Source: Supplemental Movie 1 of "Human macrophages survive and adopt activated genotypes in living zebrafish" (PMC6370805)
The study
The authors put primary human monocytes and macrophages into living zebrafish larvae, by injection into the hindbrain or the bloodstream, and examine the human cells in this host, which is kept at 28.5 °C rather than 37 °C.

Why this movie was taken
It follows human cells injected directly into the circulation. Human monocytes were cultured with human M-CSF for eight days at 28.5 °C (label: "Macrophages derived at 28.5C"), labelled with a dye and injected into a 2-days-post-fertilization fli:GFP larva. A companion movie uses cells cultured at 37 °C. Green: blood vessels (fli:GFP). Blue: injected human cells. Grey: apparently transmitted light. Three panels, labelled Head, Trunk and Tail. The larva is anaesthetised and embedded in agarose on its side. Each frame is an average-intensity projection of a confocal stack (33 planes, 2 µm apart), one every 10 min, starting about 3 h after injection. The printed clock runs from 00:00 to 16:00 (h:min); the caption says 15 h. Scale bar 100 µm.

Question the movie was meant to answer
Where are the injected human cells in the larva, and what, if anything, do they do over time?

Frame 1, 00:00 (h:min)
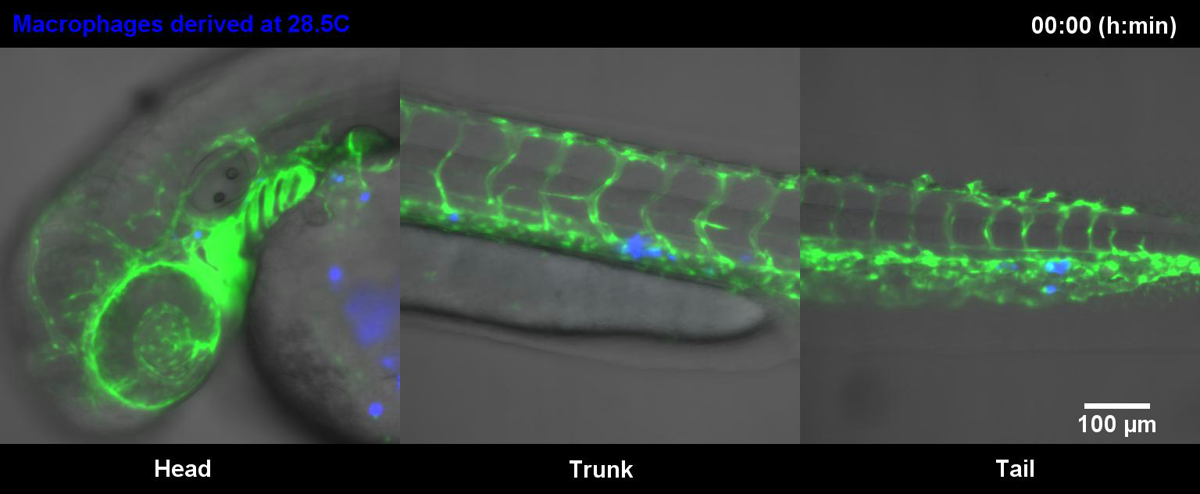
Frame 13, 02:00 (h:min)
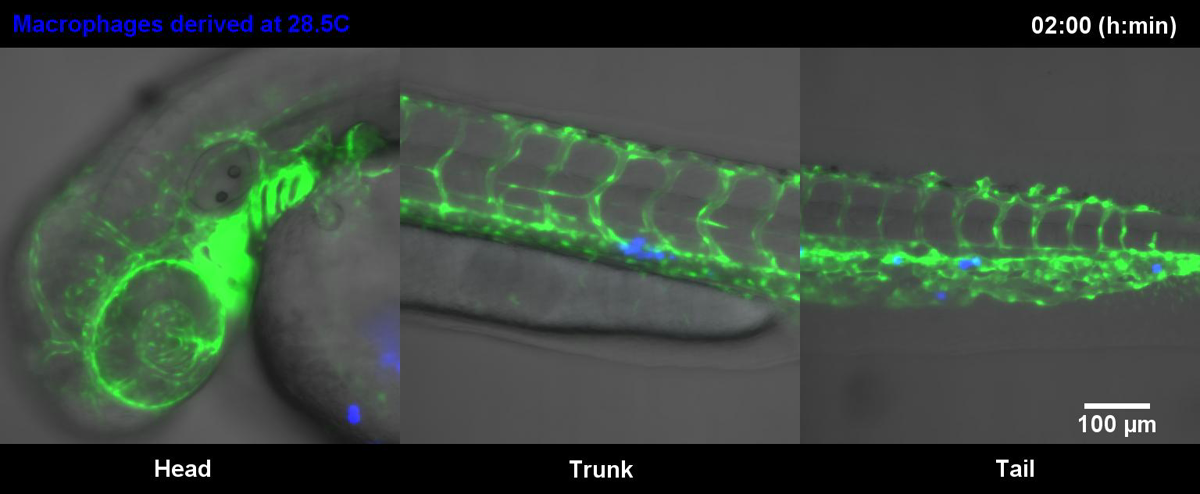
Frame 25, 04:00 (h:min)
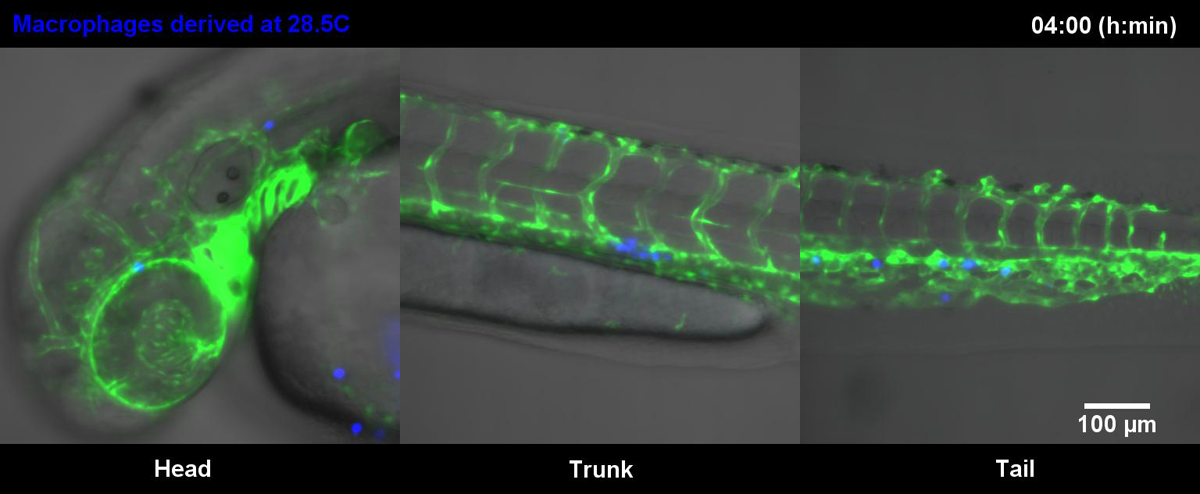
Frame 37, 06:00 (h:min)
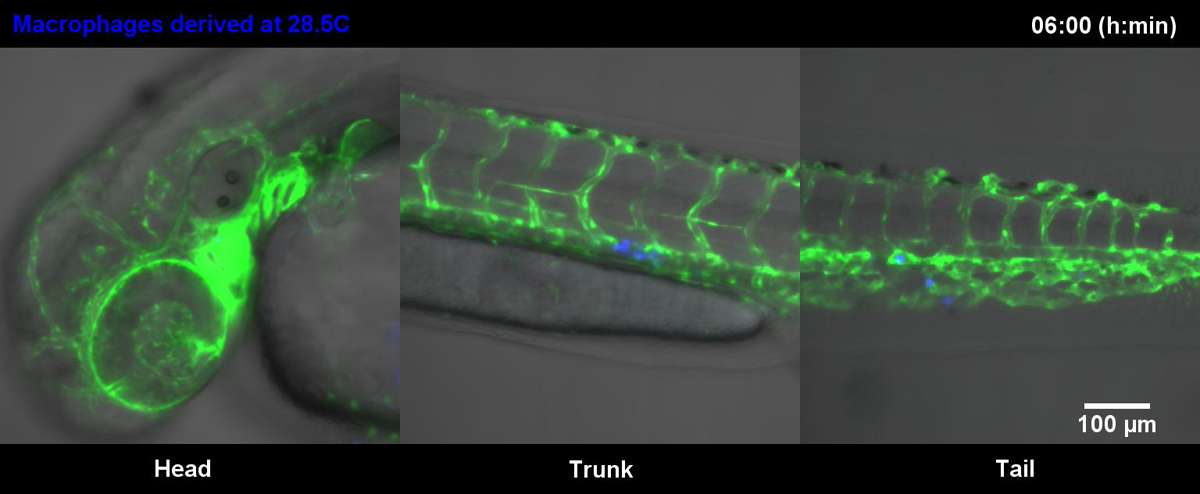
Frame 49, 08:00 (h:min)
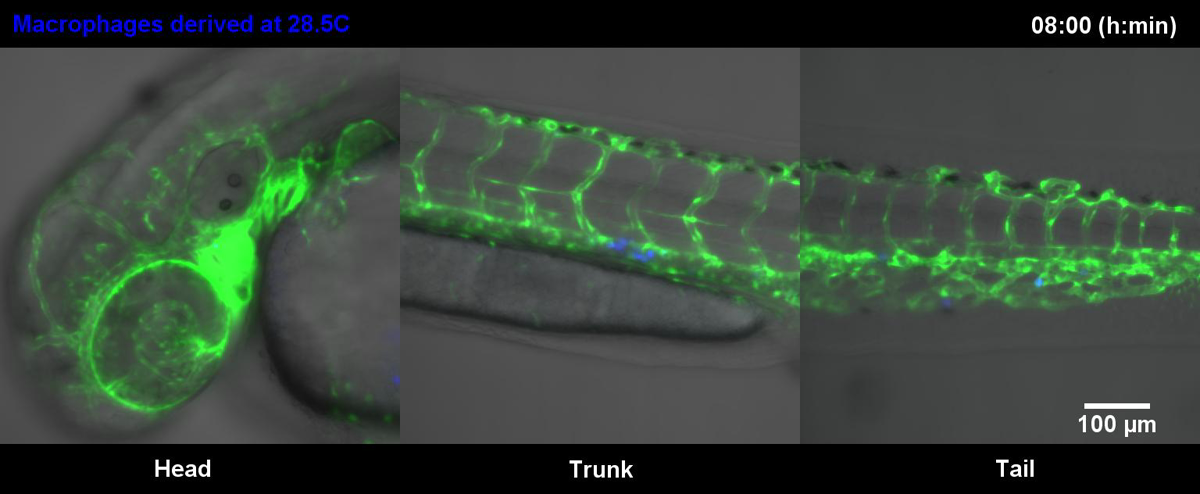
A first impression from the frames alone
Yolk cells nearly vanish and return as a second wave, perhaps from a retained deposit rather than fresh arrival from blood. Seen: a large out-of-focus patch lies over the yolk at 00:00, shifts ventrally and fades toward the edge of the field. Sharp yolk cells are almost absent around 06:00–08:00, then several rounded, bright cells accumulate at the ventral margin from 10:00 to 12:40. Tail and trunk show no comparable late increase. Knowledge: intravenous injection at this age often uses the vein over the yolk, though the route here is not stated. Inference: a deposit near the injection site may have moved out of view or focus, then re-entered as the yolk and vein changed shape. Slow release from it could also explain why new cells keep lodging elsewhere all night. Collection of circulating cells in a slow-flow sinus is the alternative.

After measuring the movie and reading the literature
Yolk "second wave" is probably an edge-of-view effect
Human cells over the yolk of one fish larva seem to vanish and return, but a dim patch stays at the edge of the picture all night, and most of the countable late cells came up where there was already blue signal, so at least part of the "return" looks like cells drifting back into view and focus, not a fresh wave.

The missing test comes first: nothing marks the early patch, and the head panel ends where it sits, so whether the late yolk cells are the early ones cannot be settled from this one larva.

The dip and return are real in the pixels. Blue area over the yolk falls from 3548 px to 0-114 px between frames 37 and 50, then rises to 956 px at frame 77 and 1498 px at frame 92. The first reader missed a brief tail rise, 154 to 538 px.

But the patch does not wholly vanish. A blue band remains at the right edge in 97 of 97 frames, though its summed signal drops from 48-78k to 10-11k in the gap. Its upper border moves ventrally, 63 steps against 9 back, and the green landmarks on the yolk move ventrally too, about 1 to 1.4 px per frame for nine hours, while the eye stays within 4 px. So the yolk wall moves beneath a fixed crop, and an early sharp cell leaves through the bottom edge alongside a green one.

Of 7 new yolk cell tracks starting in frames 55-84, 5 had blue signal at the same spot four frames before and 2 had none. On the image sheets a blur resolves into round cells. This fits a retained patch returning to view and focus. The support is limited: only 2 of the 5 began clear of the edge, 11 of 25 new tail tracks also had precursors, and blue and green step velocities correlate at only 0.2-0.3. One edge cell held its height for frames 45-57 while the green dots slid past. Green nuclei brighten but do not narrow. I put re-entry as the larger part at about 60%, and fresh arrival as the larger part at about 30%. Some fresh arrival is seen: the two cells at frames 59 and 61.

The patch is probably not an injection deposit. The paper injected the posterior cardinal vein, drawn behind the yolk, and Figure 3b shows a dense trunk lump. Pooling in the yolk sinus is my inference. Slow release to the rest of the body is untested.

The 37 °C companion shows yolk loss without return, 0 of 1. The source paper, in the passages, Figures 3-7 and supplement text read, does not report it. The nearest opened paper describes human cells collecting ventrally after injection into the duct of Cuvier. What remains is a caution: yolk counts here should not be read as recruitment.

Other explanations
1. Fresh collection of circulating or crawling cells. For: 2 of 7 late tracks without precursor, 4 of 7 starting at the edge, and a brief tail rise. Against: blurred precursors in the 2 clear non-edge cases. Certain as a minor part; about 30% as the larger part.
2. Patch is an injection-site deposit. Methods: posterior cardinal vein; Fig 3 legend: caudal vein, needle drawn behind the yolk; Fig 3b shows a dense trunk lump like the one in the movie. About 7%; separate from where the late cells come from.
3. Slow release seeding other regions. Untested and untestable here: patch cropped, no photoconversion.
4. Stage drift or display scaling. Eye at most 4 px; trunk blue falls while yolk rises. Under 5% as main cause.
5. Division or dye change. No division seen in frames viewed; not measured. Under 5%.

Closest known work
Nearest: PMC10599014 (passages opened): human NK and breast cancer cells injected into the duct of Cuvier; accumulation in tail, head and ventral region. Same: human cells collecting ventrally after intravenous injection. Differs: other cells, injected over the yolk, no yolk time course in the passages read.
PMC3978640 (passages opened): cancer cells in the duct of Cuvier of 48 hpf fli1:GFP fish, spreading through the vessels; follows tail invasion.
PMC6370805 (source, opened): same movie, no yolk dynamics.
Left as new: only a caution about this movie's yolk counts; no new biology is established. Five searches gave no paper on an apparent second wave.

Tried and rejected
Failed runs: a check printed nothing, a check errored; rerun in a check. Earlier claims dropped after a check: 'most late cells resolve from a blur' (now 5 of 7, only 2 clear of the edge), 'border moves one way only' (9 of 96 steps go back), and 'green nuclei sharpen' (they brighten only). Fine/total blue ratio (0.08 to 0.27) follows signal level and is not used. Per-step velocities correlate weakly. Backward cell fit before f67 jumped to another cell. Precursor null is lax and not matched for edge position; tail control 11 of 25 weakens it.

